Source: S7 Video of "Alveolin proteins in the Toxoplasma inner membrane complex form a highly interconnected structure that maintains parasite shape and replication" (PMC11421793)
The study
The authors knock out IMC6, a protein of the cytoskeletal network beneath the membrane sacs of the inner membrane complex in Toxoplasma gondii, and test parasite shape, motility, invasion and replication. They compare wild type, the knockout (Δimc6) and a complemented strain (IMC6c).

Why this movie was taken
It is the representative field for the IMC6c strain in the 3D motility assay; separate movies show wild type and knockout. IMC6c is the knockout carrying full-length IMC6 with a V5 tag, driven by the IMC6 promoter. Extracellular parasites, mechanically released from host cells, are in a Matrigel-based gel in a flow chamber. The view is a single greyscale panel that looks like brightfield, with no fluorescent marker visible. The methods describe brightfield stacks of 21 planes 1 µm apart with a 60X objective; how the planes were combined or selected for this movie is not stated. The printed clock runs from 0 to about 1 min 40 s over 120 frames (about 0.84 s apart if evenly spaced). Scale bar 10 µm.

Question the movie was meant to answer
Do parasites of this strain move in a 3D gel, and if so, how, and along what kind of paths?

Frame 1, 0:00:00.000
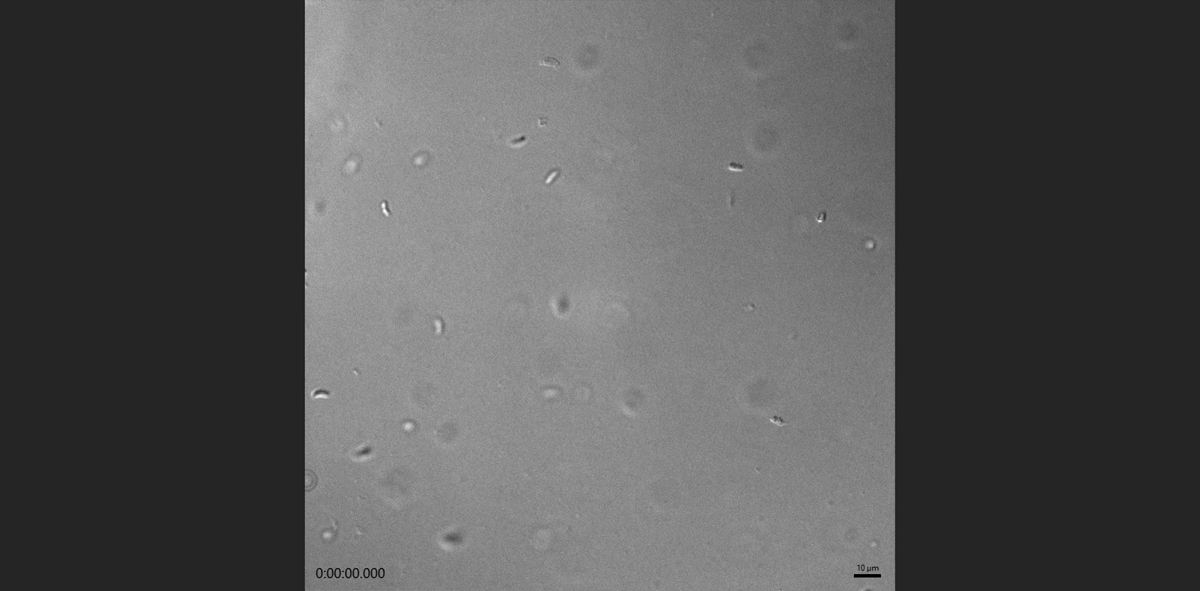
The cells here are Toxoplasma tachyzoites, mechanically freed from their hosts and suspended in a Matrigel-based gel, where the only way to travel is to glide. In other work on tachyzoites, gliding depends on myosin A anchored in the inner membrane complex, the flattened sacs beneath the plasma membrane. The motor drives short actin filaments rearward, and these are coupled to adhesins such as MIC2 that grip the surroundings, so the cell moves apical end first. In 3D gels wild-type tachyzoites typically follow corkscrew paths, probably because the curved body and its spiralling cortical microtubules add a twist to the thrust.

IMC6 belongs to the alveolin meshwork lining those sacs, which stiffens the cell and helps hold its crescent shape. These parasites are the knockout with tagged IMC6 restored, so the assay asks whether they move in the gel and along what kind of paths.

At time zero the parasites lie singly and well apart, pointing in many directions. The sharpest are elongated bodies roughly 6 µm long, several gently curved, as expected of tachyzoites with an intact cortex. Blurred discs and smudges are probably parasites or debris at other depths. A single frame cannot show which cells are already gliding.

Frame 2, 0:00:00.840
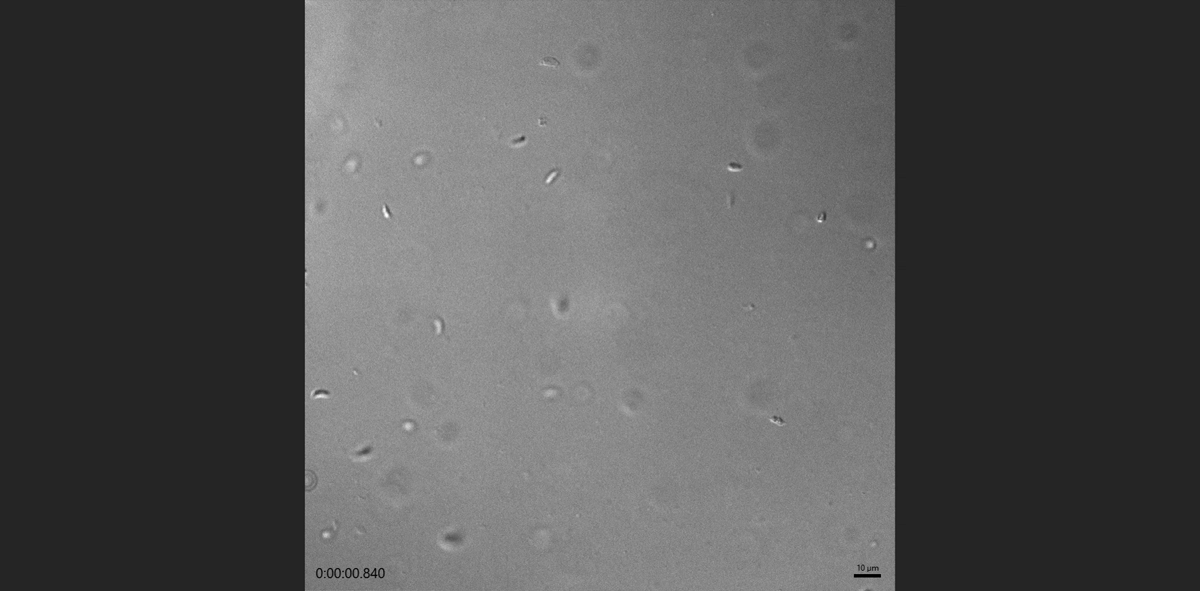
At least one parasite already appears to be gliding. The slender tachyzoite in the left part of the group advances about 1 µm roughly along its long axis in 0.84 s, while most neighbours hold position. That suggests the cell is moving itself rather than being carried by gel drift, at about 1 to 1.5 µm/s, within the range reported for tachyzoites gliding in Matrigel (mean near 0.6 and maximum near 2 µm/s, PMC3906025). The likely driver is the actin-myosin motor described earlier, but one step is too short to reveal a path.

The same cell changes from a kinked, notched outline to a shorter, straighter one. It is probably rolling or tilting as it advances, so its curved body is seen from another side, as a corkscrew path would require; brief bending of the body is also possible.

The crescent-shaped parasite below it neither moves nor reorients. It and the other still parasites may be resting, poorly attached or dead; 0.84 s cannot separate these.

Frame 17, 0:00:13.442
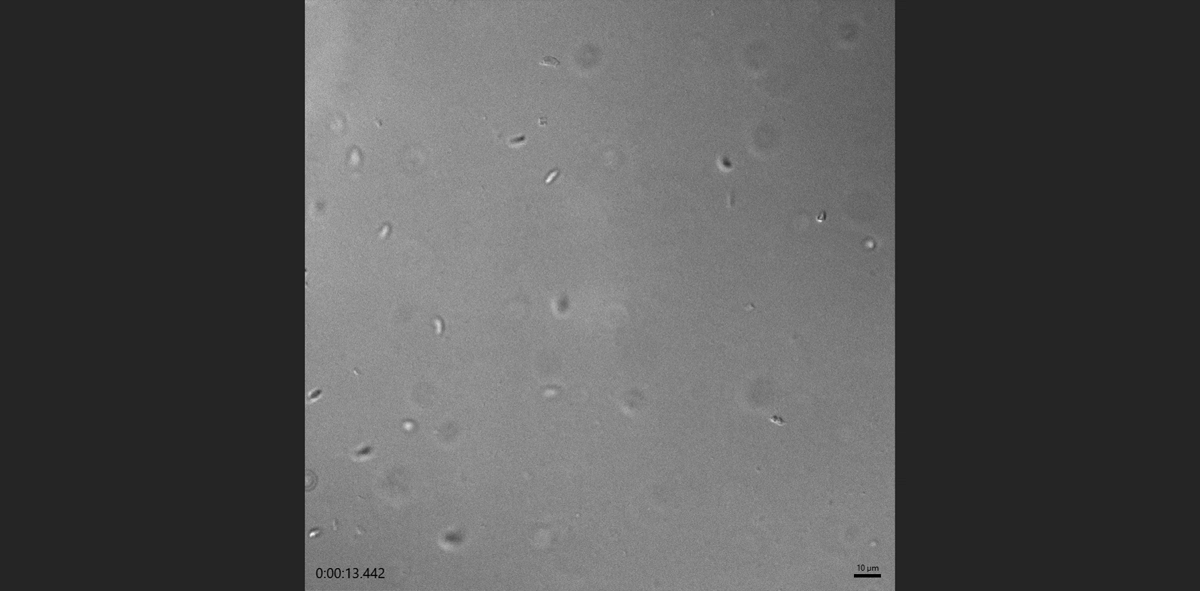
Several complemented parasites are now clearly gliding on their own, because neighbours a few body lengths away stay put and gel drift would have carried them all. The slender tachyzoite advances about 7 µm in 12.6 s, an average near 0.6 µm/s, but unevenly: roughly 0.4 µm/s while it foreshortens, then about 0.8 µm/s as it lengthens again. Its axis starts tilted to one side, becomes nearly end-on, then tilts to the other side. That swing fits a curved body rotating as it advances, probably part of a corkscrew turn, though no full turn is yet visible.

Two parasites at the left edge also travel about 2 and 5 µm while reorienting, and a blurred cell near that edge shifts nearly 3 µm as it swings upright, then holds. The upper right parasite moves about 4 µm in the first 6 s, tips toward end-on, then stops advancing sideways; it may have stalled or turned along the depth axis. One blurred cell above the slender tachyzoite fades into a broad ring while its neighbours keep their focus, suggesting travel in depth.

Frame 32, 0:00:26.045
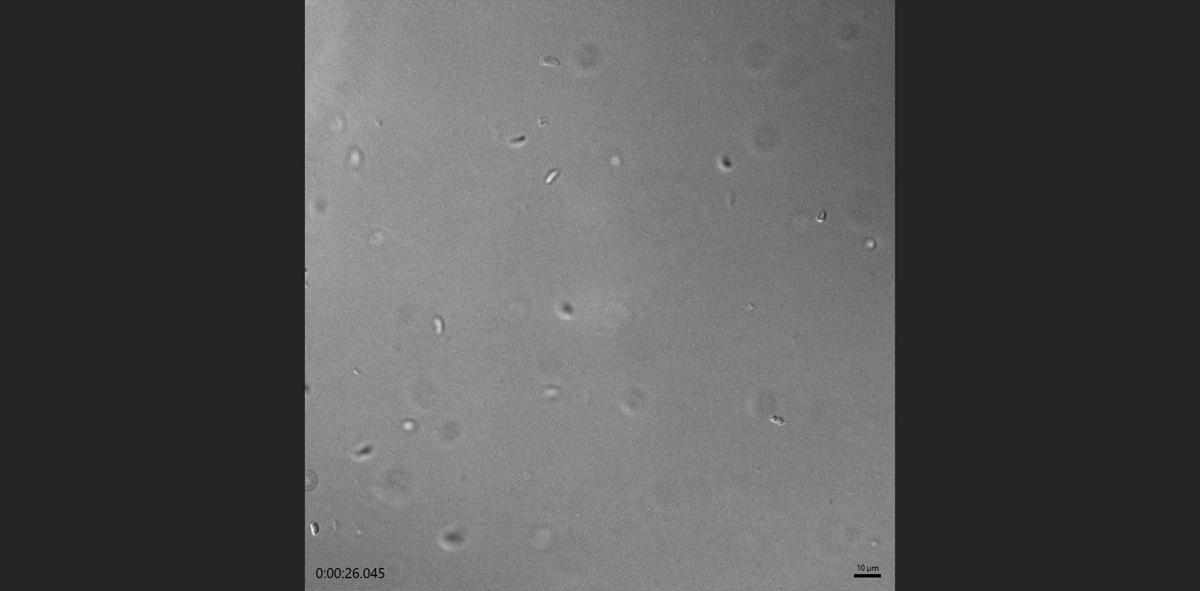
The motile parasites are now steering through depth as well as across the plane. The slender tachyzoite slides only about 3 µm more, mostly in the first 8 s, shortens to a spot and then blurs into a faint ring in place. Its neighbours keep their focus, so it has probably tipped along the depth axis and glided out of focus rather than stopped. A blurred cell to the right of the upper central pair does the reverse, sharpening from a faint ring to a compact spot.

The lower left-edge parasite shrinks to an end-on dot, then lengthens again with its axis swung to a new direction, while the upper one foreshortens as it leaves the field. Such turns fit a curved body following a corkscrew under motor thrust, though no full helical turn is resolved here. The central blurred parasite creeps 2 to 3 µm. At the lower right, a strongly blurred parasite that had stayed put sets off near 0:20 and travels about 5 µm, so cells well outside the focal plane glide too.

Most sharp parasites, including the crescent, stay still, so motility varies between cells; stationary ones may be paused, poorly attached or dead.

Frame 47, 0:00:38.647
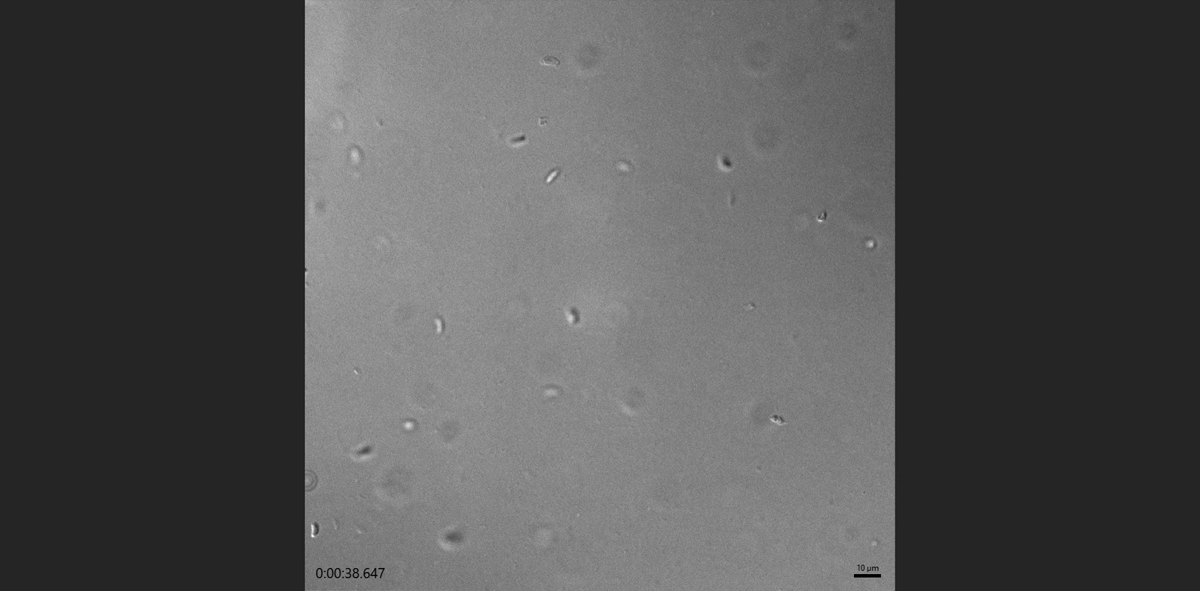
The complemented parasites seem to be gliding in bursts rather than at a steady pace. The blurred cell that sharpened earlier, to the right of the upper central pair, slides 3 to 4 µm in the first 4 to 5 s (roughly 0.7 µm/s), lengthens from a compact spot into a short oblique body, then holds. It has probably tipped from near end-on toward the image plane. The out-of-focus parasite at the lower right turns and glides about 5 µm, slowing through the interval.

The central parasite covers 3 to 4 µm, mostly in the first 6 to 8 s, while its axis swings from oblique to nearly upright and its outline sharpens, so it is turning and perhaps changing depth. These slowdowns could be slow phases of a corkscrew or true pauses with less motor drive or adhesion. In other work, wild-type tachyzoites in Matrigel do both, moving in bursts and sometimes pausing where the path bends most (PMC3906025).

The upper left-edge parasite leaves view, while the lower one has nearly stopped. The crescent and most other sharp cells stay put, which again rules out gel drift. No full helical turn is resolved.

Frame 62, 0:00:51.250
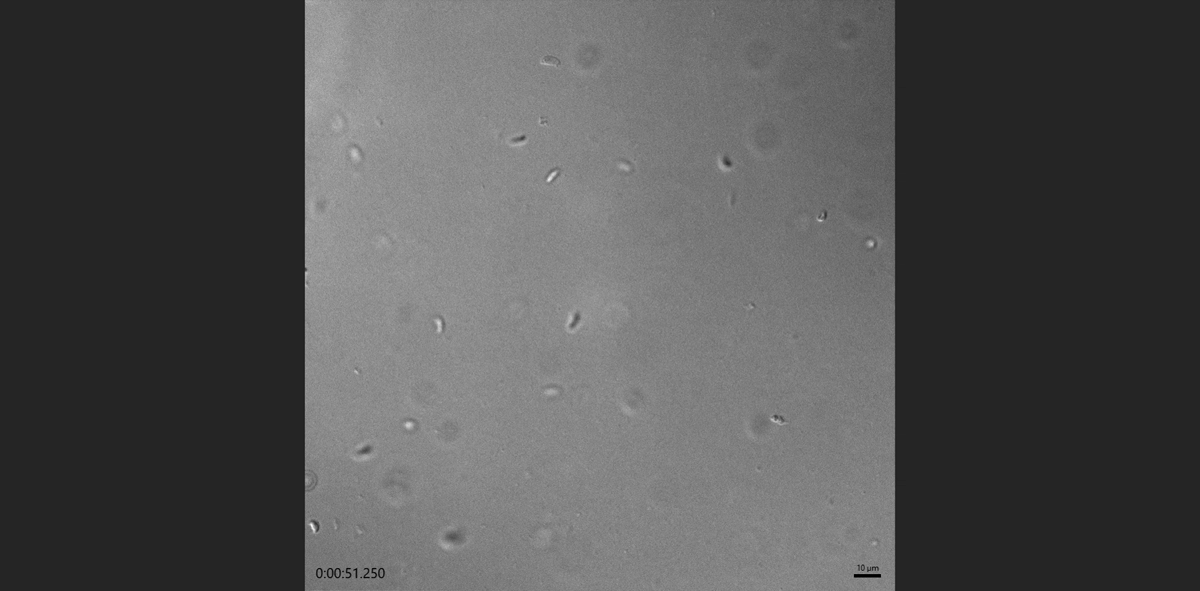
Few of the cells in focus are gliding now, and the central parasite shows a short turn followed by a hold. Over roughly the first 5 s it advances only 1 to 1.5 µm, while its axis swings from near upright to a clear oblique tilt and its compact outline lengthens. It has probably rolled and levelled toward the image plane, showing more of its long side. It then keeps nearly the same place and tilt for about 7 s.

Reorientation stops together with travel, so this looks like a true pause rather than a slow phase. That does not argue against a corkscrew path: in other work, wild-type tachyzoites in Matrigel sometimes pause at the tightest part of a turn before starting another cycle (PMC3906025). Motor drive or adhesin grip may have lapsed; brightfield cannot tell which.

The lower left-edge parasite stays upright for most of the interval, then tilts in the last 3 s or so with about 1 µm of travel, so it can still reorient. The out-of-focus parasite at the lower right also waits, then slides nearly 3 µm in the last 4 to 5 s. The crescent and most other sharp cells remain still, and no full helical turn is resolved.

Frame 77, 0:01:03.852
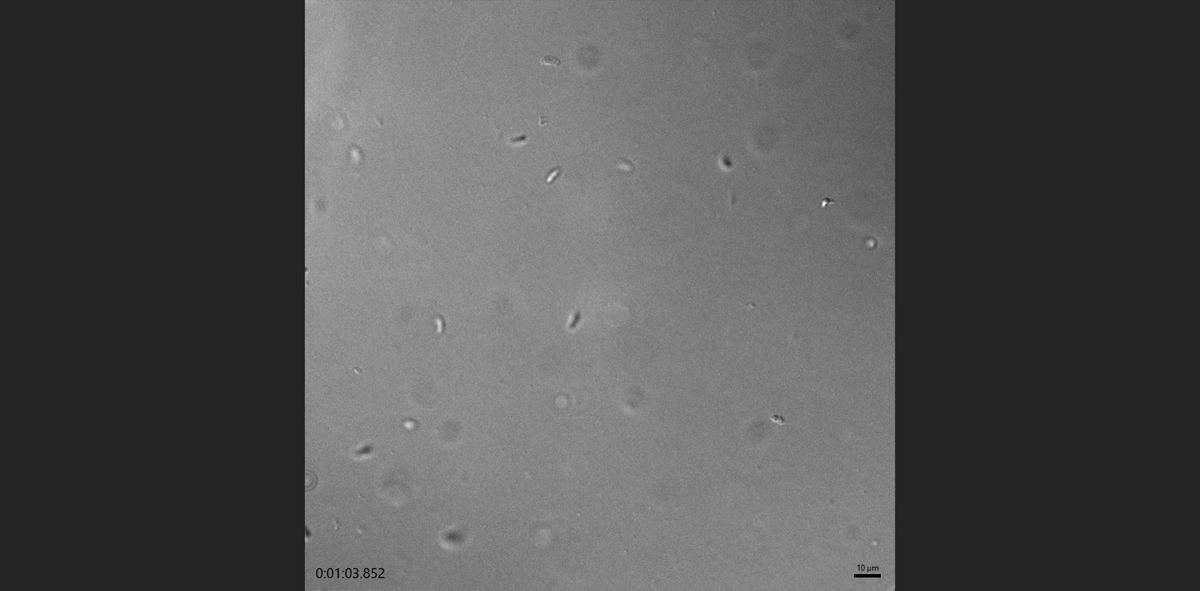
Gliding has picked up again after the lull, with resting parasites starting off in bursts. The right-hand parasite, motionless until now, sets off near 0:57 and advances roughly 5 µm in about 5 s, peaking just over 1 µm/s. Its body lengthens upright and then looks hooked and short as it slows by more than half and turns sideways by about 60 degrees, as a curved cell would when rolling through part of a corkscrew turn.

Below the central parasite, a blurred cell starts within about a second of it and slides about 5 µm obliquely while shrinking from an oval to a faint ring, so it is probably tipping along the depth axis and leaving focus. At about the same time a faint ring-like cell to the left of the central parasite shifts and reverses its contrast, probably also moving in depth. These starts, 35 to over 100 µm apart, come without any jolt in still neighbours; their timing may be coincidence.

The lower left-edge parasite swings toward horizontal and glides partly out of view. The cells head in different directions, which rules out a common flow. A resting cell can therefore remain competent to move; renewed motor drive or adhesin grip may trigger each start, but brightfield cannot show which. The central parasite and crescent stay put, and no full helical turn is resolved.

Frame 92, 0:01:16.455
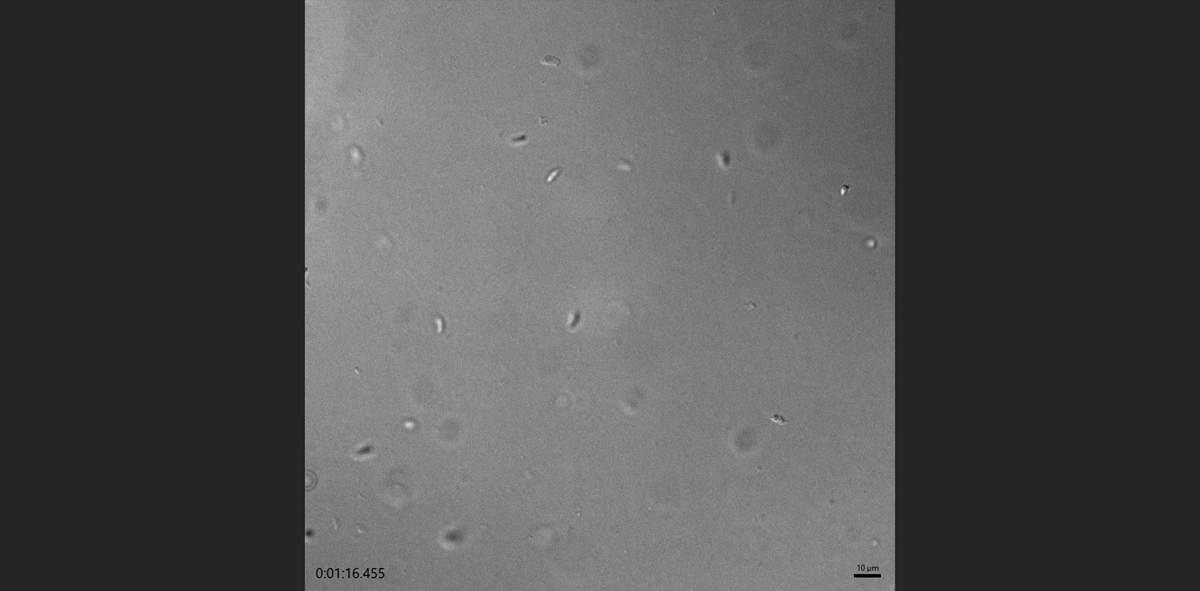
The right-hand parasite keeps gliding throughout, and its path now repeats itself: about 9 µm long, it runs sideways at 0.6 to 0.8 µm/s, then bends back most of the way toward its first heading and speeds up to about 1 µm/s near 1:12. It slows to about 0.3 µm/s by 1:16. Meanwhile its body swings from hooked to sideways, through oblique to upright, and finally becomes compact, probably tipping along the depth axis. With the upright-to-sideways swing seen before, its projected axis has gone through about one cycle, and its speed has risen and fallen with it.

This is the best hint so far of a corkscrew. In other work, wild-type tachyzoites in Matrigel follow irregular helices, fastest where the path is straightest and slowing as it bends (PMC3906025). Without depth, a curved glide with tilting remains possible.

Near the lower right, the out-of-focus parasite creeps at first, then glides about 5 µm the opposite way. The long-stalled upper right parasite lengthens from about 1:11 and creeps 1 to 2 µm, so it can still move. The crescent and central parasite remain still.

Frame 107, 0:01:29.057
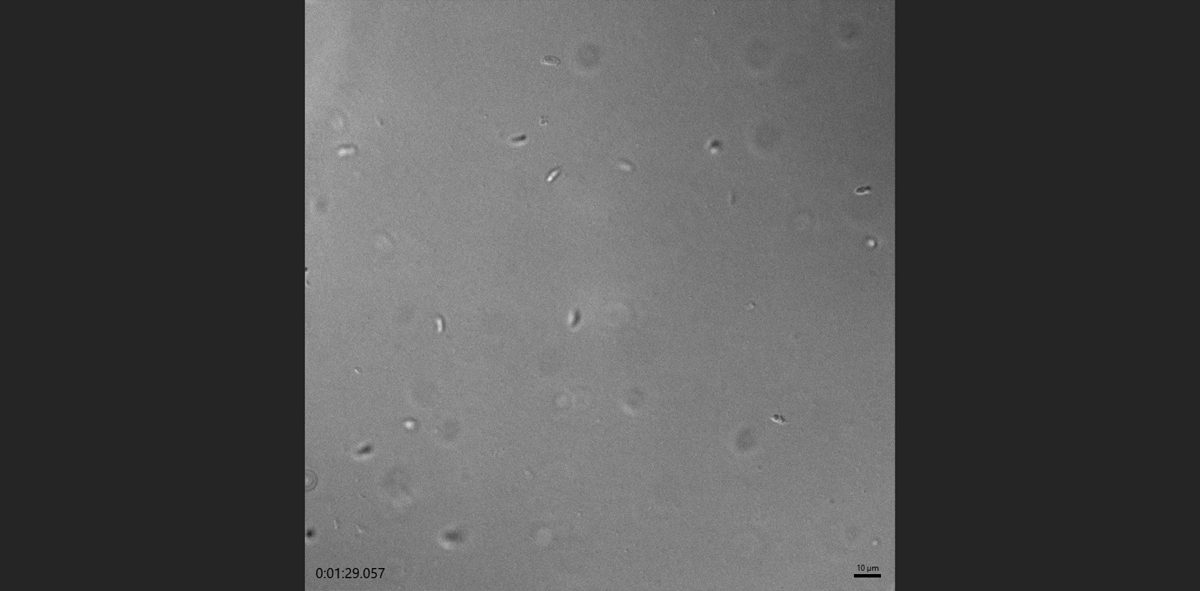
The right-hand parasite is still gliding after about 30 s, and its changing outline strengthens the case for a corkscrew. From near end-on it opens into a clear crescent, then flattens into an almost straight rod, as a rigid curved body would when rolling about its path. It covers about 7 µm overall, at roughly 0.4 to 0.5 µm/s while the crescent opens and then nearer 1 µm/s as it straightens. Tachyzoites on helical paths vary their speed like this in other work, though depth is still unmeasured and active bending could contribute.

The upper right parasite, which had only crept after its long stall, now glides about 6 µm and foreshortens to a spot. A cell near the left edge holds for about 6 s, then swings from upright to sideways and advances about 4 µm. Both starts show that stillness can be a reversible pause. The central parasite changes tilt slightly, while the crescent-shaped cell below the left group stays put.

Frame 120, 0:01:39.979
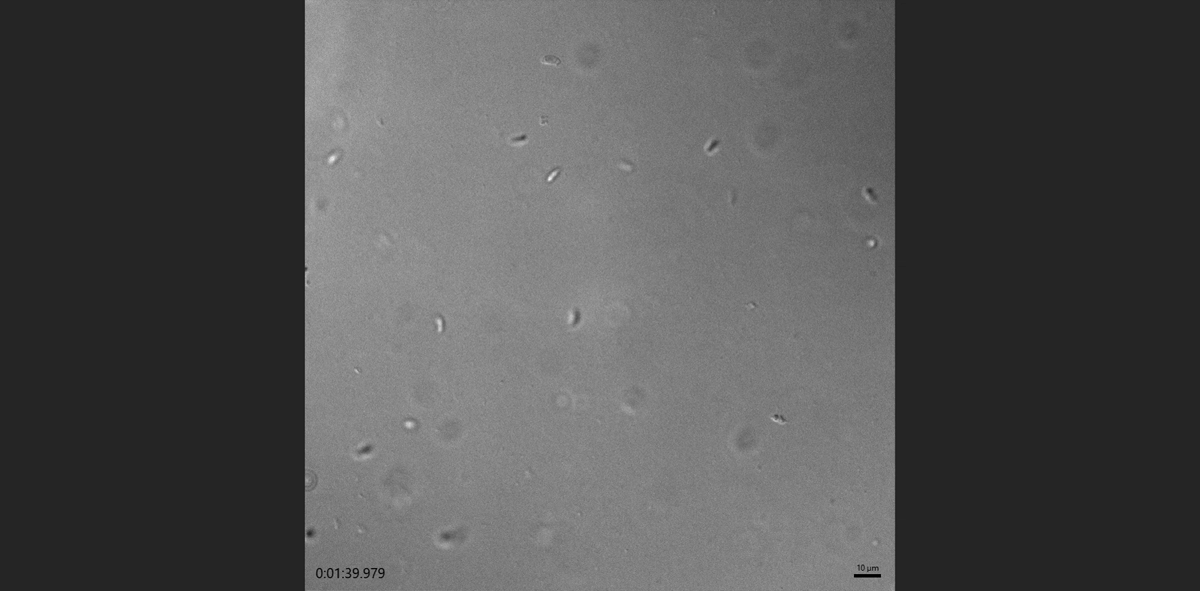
The right-hand parasite keeps turning as it glides, now about 40 s into its run. From a sideways rod it shrinks to a compact spot by about 1:32 and nearly halts in the plane for some 4 s, then sets off again from about 1:36 along a new heading, lengthening with its axis tilted that way. The body has looked short, at or toward end-on, near 1:03, 1:18 and 1:33, roughly 15 s apart. Each time travel slowed and the path then changed direction, giving a zigzag with faster legs between slow bends. This repeat is the strongest corkscrew evidence here, and the halts may be stretches spent moving along the unmeasured depth axis. The legs are unequal and the last heads a new way, so any helix is irregular, as in wild-type tachyzoites in other work (PMC3906025).

The parasite near the left edge glides about 5 µm in 6 to 7 s while swinging from sideways to oblique, then holds. The upper right parasite lengthens from a spot to a tilted rod within about 3 s with under 1 µm of travel, so reorientation can occur almost without advance.

The central parasite and most others stay put. Overall, IMC6c parasites can glide in this gel, intermittently and on turning paths; judging rescue requires the wild-type and knockout strains measured the same way.

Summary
Toxoplasma tachyzoites glide using myosin A anchored in the inner membrane complex. In other work, this motor drives actin coupled to surface adhesins rearward, while the IMC6-containing alveolin meshwork stiffens the curved cell. None of these molecules is visible here.

Complemented parasites moved individually past still neighbours, so gel drift does not explain their travel. From 0:00 to 0:26 the slender tachyzoite glided about 10 µm, turned toward end-on and blurred, probably leaving focus. The upper right parasite moved about 4 µm and stalled by 0:06. The central parasite advanced and turned from about 0:16, then held from about 0:44. An out-of-focus parasite at the lower right covered about 20 µm in several episodes between 0:20 and 1:16. After a lull near 0:51, three separate cells started within about 2 s. One, the right-hand parasite, set off near 0:57 and travelled about 24 µm by 1:40, averaging 0.6 µm/s, with peaks near 1 µm/s and near-halts between. The upper right parasite restarted at about 1:11. Many cells, including the crescent-shaped one, never moved appreciably, whether resting, poorly attached or dead.

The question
The movie clearly shows that some IMC6c parasites move in the gel: compare the slender tachyzoite at 0:00, 0:13 and 0:26, and the right-hand parasite at 0:51, 1:16 and 1:40. They move independently, intermittently and in different directions, turning and apparently changing depth. The path type is probably an irregular corkscrew in the best-followed cell. The right-hand parasite's path zigzags; it slows, looks short and changes heading near 1:03, 1:16 to 1:18 and 1:33, and runs faster between, opening into a crescent and straightening on the way. That matches the periodic but irregular helices, with slow bends and pauses, reported for wild-type tachyzoites in Matrigel (PMC3906025), and the companion wild-type movie also contains wavy tracks. Without depth coordinates, a curved or irregular glide remains possible. Parasites glide in the companion knockout movie too, so movement alone does not show rescue, and one field cannot give a motile fraction for the strain.

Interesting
1. Long stillness can be reversible. The upper right parasite stayed in place for about a minute, and the right-hand one for nearly as long, before each glided many micrometres. Calcium signalling or adhesin engagement might trigger restarts. I am confident of the restarts but not the cause; calcium reporters imaged during tracking, with or without an ionophore, could test this.

2. Turning can separate from travel. The upper right parasite lengthened from a spot to a tilted rod within about 3 s, late in the movie, with little in-plane advance. It may pivot on a local adhesion, or move in depth. Confidence is moderate; fast volumetric imaging with myosin A depletion would separate active pivoting from passive rotation.

3. Rolling may have a regular period. The right-hand parasite's short views and slow bends recurred three times, about 15 s apart, perhaps one helical turn each. Confidence is low to moderate, from one cell. Three-dimensional tracking across the three strains could test whether IMC6-dependent curvature sets pitch and period.

